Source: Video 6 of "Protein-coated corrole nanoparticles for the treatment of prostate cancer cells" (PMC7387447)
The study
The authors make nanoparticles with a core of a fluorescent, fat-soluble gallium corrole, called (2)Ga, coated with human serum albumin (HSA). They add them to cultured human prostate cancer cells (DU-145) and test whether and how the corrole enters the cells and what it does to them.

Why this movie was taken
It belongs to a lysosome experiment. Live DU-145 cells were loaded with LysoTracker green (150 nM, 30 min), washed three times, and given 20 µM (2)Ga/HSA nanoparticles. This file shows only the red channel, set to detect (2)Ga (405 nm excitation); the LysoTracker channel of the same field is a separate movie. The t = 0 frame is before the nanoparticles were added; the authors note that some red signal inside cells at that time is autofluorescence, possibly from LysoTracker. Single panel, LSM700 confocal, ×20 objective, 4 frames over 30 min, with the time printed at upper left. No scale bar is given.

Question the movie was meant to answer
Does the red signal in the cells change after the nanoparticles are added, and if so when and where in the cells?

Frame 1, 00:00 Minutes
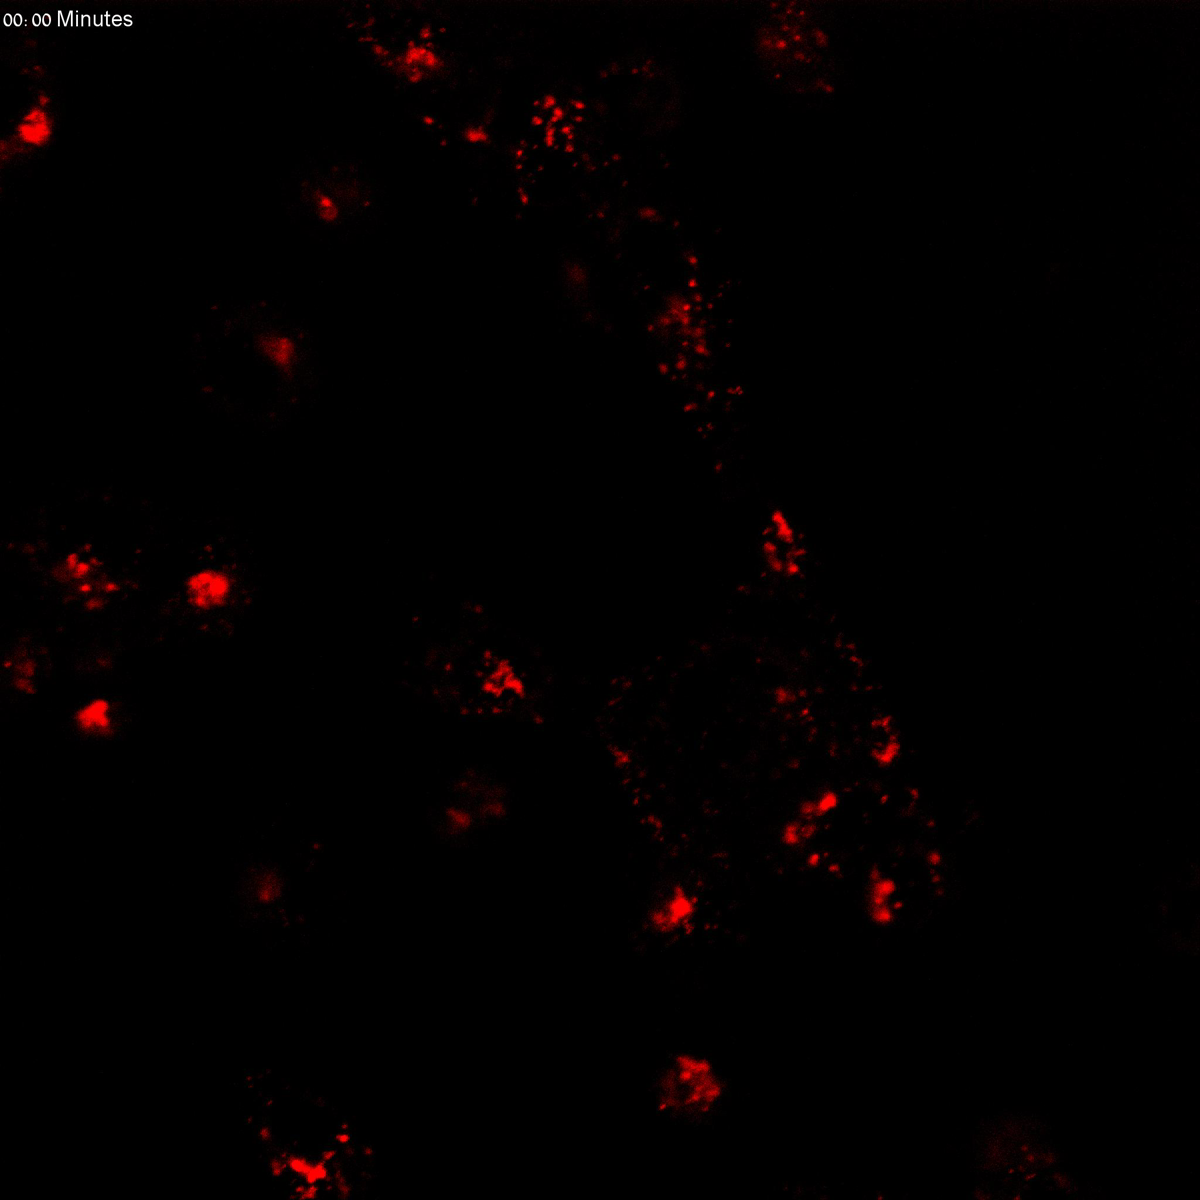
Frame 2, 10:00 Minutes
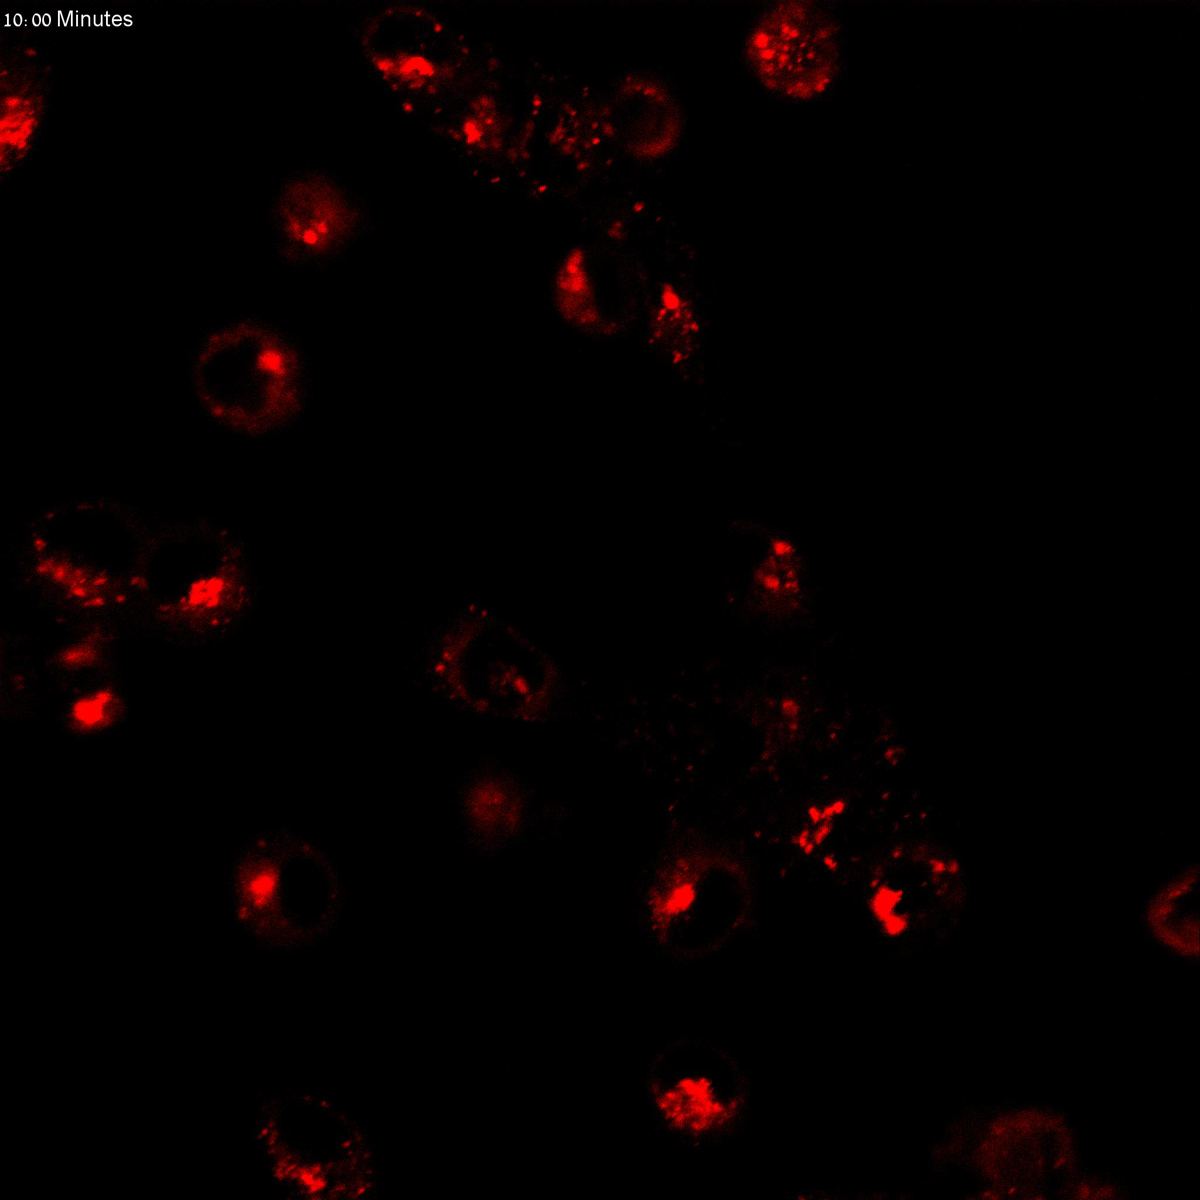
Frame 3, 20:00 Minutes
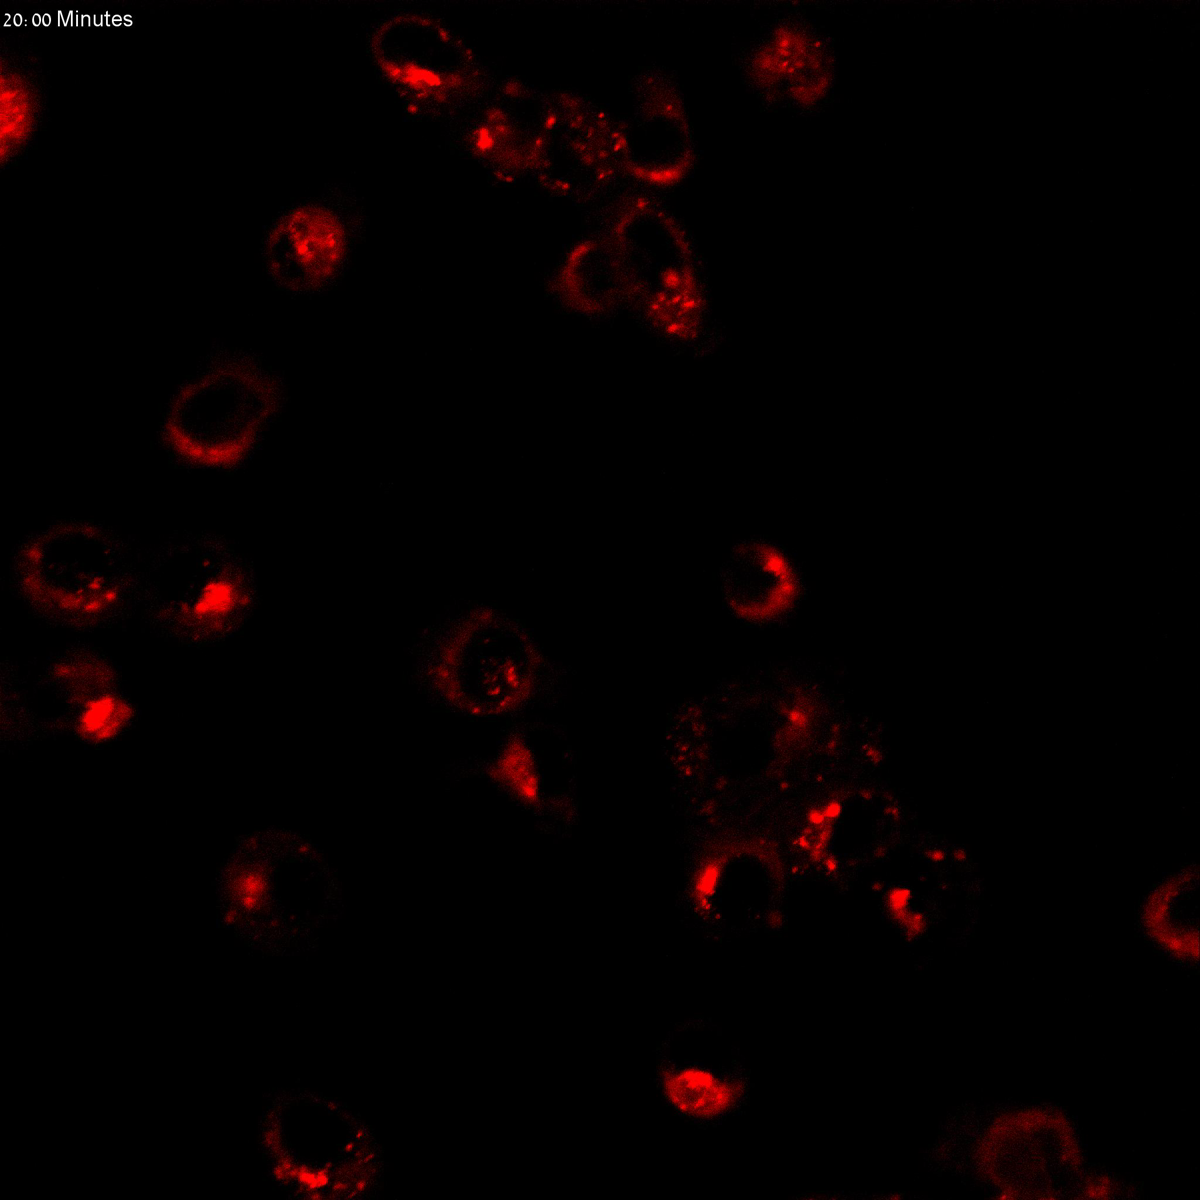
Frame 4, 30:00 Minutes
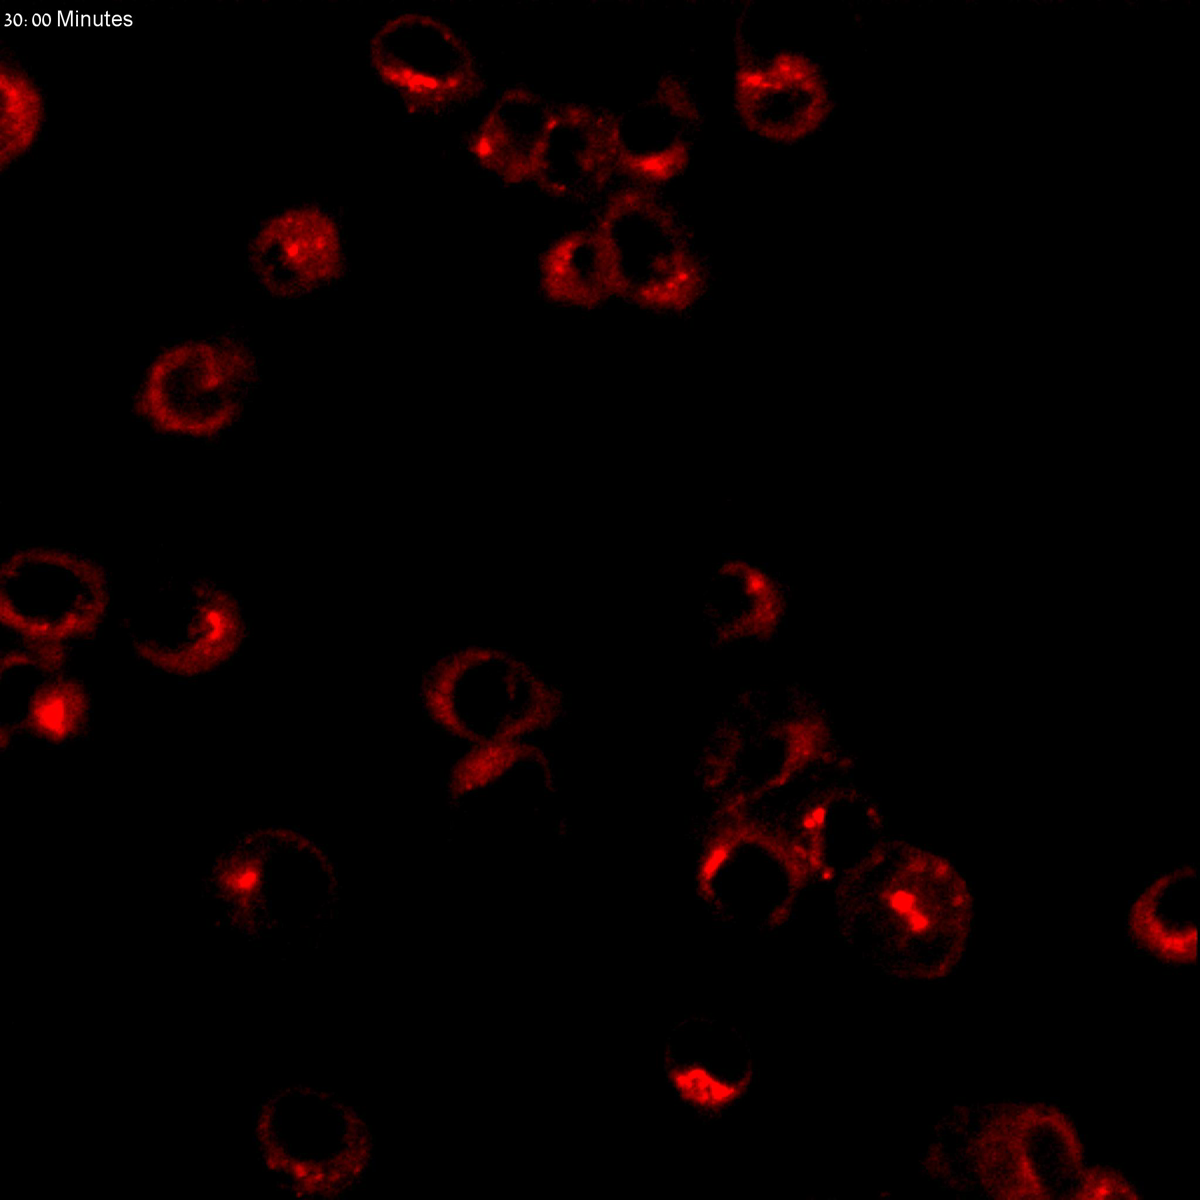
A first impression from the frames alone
Cytoplasmic corrole and loss of vesicle clusters are uncoupled from cell to cell. Frames: at 30 min the lower-chain end cell glows across its cytoplasm yet keeps a bright twin cluster, and the left crescent cell keeps a dense cluster inside its haze. The ring cell left of centre has haze but lost its cluster by 20 min, while the bottom-left cell turned from dots to a mostly smooth ring only by 30 min. Inference: if the haze came from corrole released by damaged lysosomes, cells with the most haze should have lost the most clusters. The mismatch favours direct partitioning into membranes first, with lysosome damage as a later and variable consequence, or two vesicle populations of different resistance.

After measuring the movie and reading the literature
Drug haze appears while lysosome dye remains
In one field, red drug haze rose in all 21 measured cells within 10 minutes, when the typical cell still kept about four fifths of its lysosome-dye spots, so red spots alone cannot show which lysosomes survive and the exact order of events in each cell is not settled.

What cannot be settled comes first. There is no untreated LysoTracker movie, no independent damage marker and only four frames of one field, and the order of haze and LysoTracker loss changes with threshold (haze first in 2-21 of 21 cells, loss first in 0-9).

The question was whether red haze and loss of red vesicle clusters go together in each cell, and whether a mismatch argues against corrole being released from broken lysosomes.

The red frames look broadly as described, except that "the ring cell left of centre" could be either of two cells and only one had lost its cluster by 20 min. The weak point is what red clusters mean. At t=0 no corrole is present and red rises with LysoTracker brightness, so those dots are spillover or autofluorescence, as the legend admits. A red movie without LysoTracker (Video S9) has no dots at t=0 by the same detector, yet gains cell signal from 2 min and bright perinuclear patches later; its gain and medium may differ.

The paired green movie gives the better readout. In the two cells said to keep their clusters, LysoTracker puncta had fallen to 0.29 and 0.21 of the start. Red puncta signal and LysoTracker were unrelated over 21 cells at 20 and 30 min, but that red measure also scores smooth rings, so it shows that red is a poor reporter, not that clusters survive. With LysoTracker, more haze goes modestly with less dye at 20-30 min (rho about -0.45; weaker with other settings).

The reader's preferred explanation gains support by another route. Haze rose in 21 of 21 cells by 10 min, when median LysoTracker signal was 0.83 and diffuse green did not rise; red at LysoTracker puncta exceeded spillover in 18 of 20. Three of 21 cells had, however, already lost most LysoTracker by then. In most cells early haze therefore does not need vesicle loss. Resistant vesicle populations have no specific support.

Cause is untested. De-acidification, dye leakage, quenching and imaging change remain open; diffuse green drops in every segmented cell between 20 and 30 min.

The paper already argues for direct membrane entry and lysosomal damage, without per-cell timing in what I read. It states dramatic LysoTracker loss within 10 min; Fig. 5a agrees, Video 5 mostly does not. Cell-to-cell variation in LysoTracker loss after nanoparticles is known (PMC6345847). This is a modest new case of a known kind.

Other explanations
1. Haze is corrole released from ruptured lysosomes. Against: haze at 10 min in 21/21 cells with median LTG 0.83; cell signal from 2 min in S9 without vesicle dots at t=0. For: 3/21 cells had lost most LTG with haze by 10 min; modest negative haze/LTG correlation at 20-30 min. A late contribution is possible. 0.15 as main source.

2. Two vesicle populations of different resistance. For: LTG left at 30 min ranges from 0 (cells 7, 15) to 1.09 (cell 22, haze flat at 6). Against: it was inferred from red clusters, which are a mixed signal, and both named cells lost most LTG; different uptake, rounding or focus explains as much. 0.15, essentially untested.

3. Display, focus or rounding artefact. For: cells round up, footprints shrink; LTG above 1 in cells 17, 22. Against: haze rises in 21/21 cells while diffuse green does not. 0.3 as a major share of the cell-to-cell spread; 0.05 for the whole pattern.

4. LTG loss is quenching by corrole, de-acidification, dye leakage or bleaching rather than rupture. Quenching has a precedent (PMC12898725, abstract only), but at 10 min puncta with more corrole excess had not lost more LTG (rho +0.23, p=0.33). Bleaching alone fits poorly: loss accelerates and differs widely between cells. Diffuse green falls to 0.39-0.70 of its 20-min value in every segmented cell by 30 min, fitting dye leakage or an imaging change. No untreated control. 0.4 that rupture is not the main cause.

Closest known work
Nearest opened: PMC7387447 (source): same data, direct membrane entry and LTG loss. Left as new: only the per-cell comparison in one field (haze 21/21 by 10 min with most LTG left; red clusters a mixed signal).

PMC6345847 (opened, passages): single-cell event times for LysoTracker loss, mitochondrial and oxidative events after polystyrene nanoparticles; heterogeneous timing and order. Same kind of question; different particle, hours-long, and cargo spread was not among its six markers.

PMC6381154 (opened, passages): earlier corrole NP paper in DU-145; (2)Ga in ER and lysosomes after 24 h, endocytosis proposed. Same compound and sites, no minutes-scale LTG loss in the passages read.

PMC7254985 (opened, passages): LysoTracker Green/Red fades with chloroquine and on fixation; dye loss is not specific for rupture.

PMC10189857 (opened, passages): photosensitiser nanoparticle that inserts in lysosome membranes and disrupts them on light; lysosome-targeted, unlike here.

PMC12898725 (abstract only): energy transfer from LysoTracker Green to nanoparticles. PMC9618187 (abstract only): pitfalls in nanoparticle/lysosome colocalisation.

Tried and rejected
- Disk-opening haze measure dropped because clusters leak into it; replaced by haze outside dilated puncta masks.
- Red puncta signal as a count of surviving clusters: rejected; it scores smooth rings as kept (cells 7 and 15).
- Complete uncoupling of haze and LTG: not supported; rho about -0.45 at 20-30 min in the default setting, weaker in others.
- Interval-by-interval coupling, and early haze as predictor of later LTG loss: nothing significant; coarse sampling means this is not evidence of independence.
- Corrole excess in puncta at 10 min as predictor of LTG loss: no relation (rho 0.05 with 30-min LTG).
- Haze-first in every cell: rejected; reverses to 2 haze first, 9 loss first at the strictest haze cutoff with 25% loss.
- Registration error between channels: excluded.
- Untreated LTG time-lapse as bleaching control: none listed.

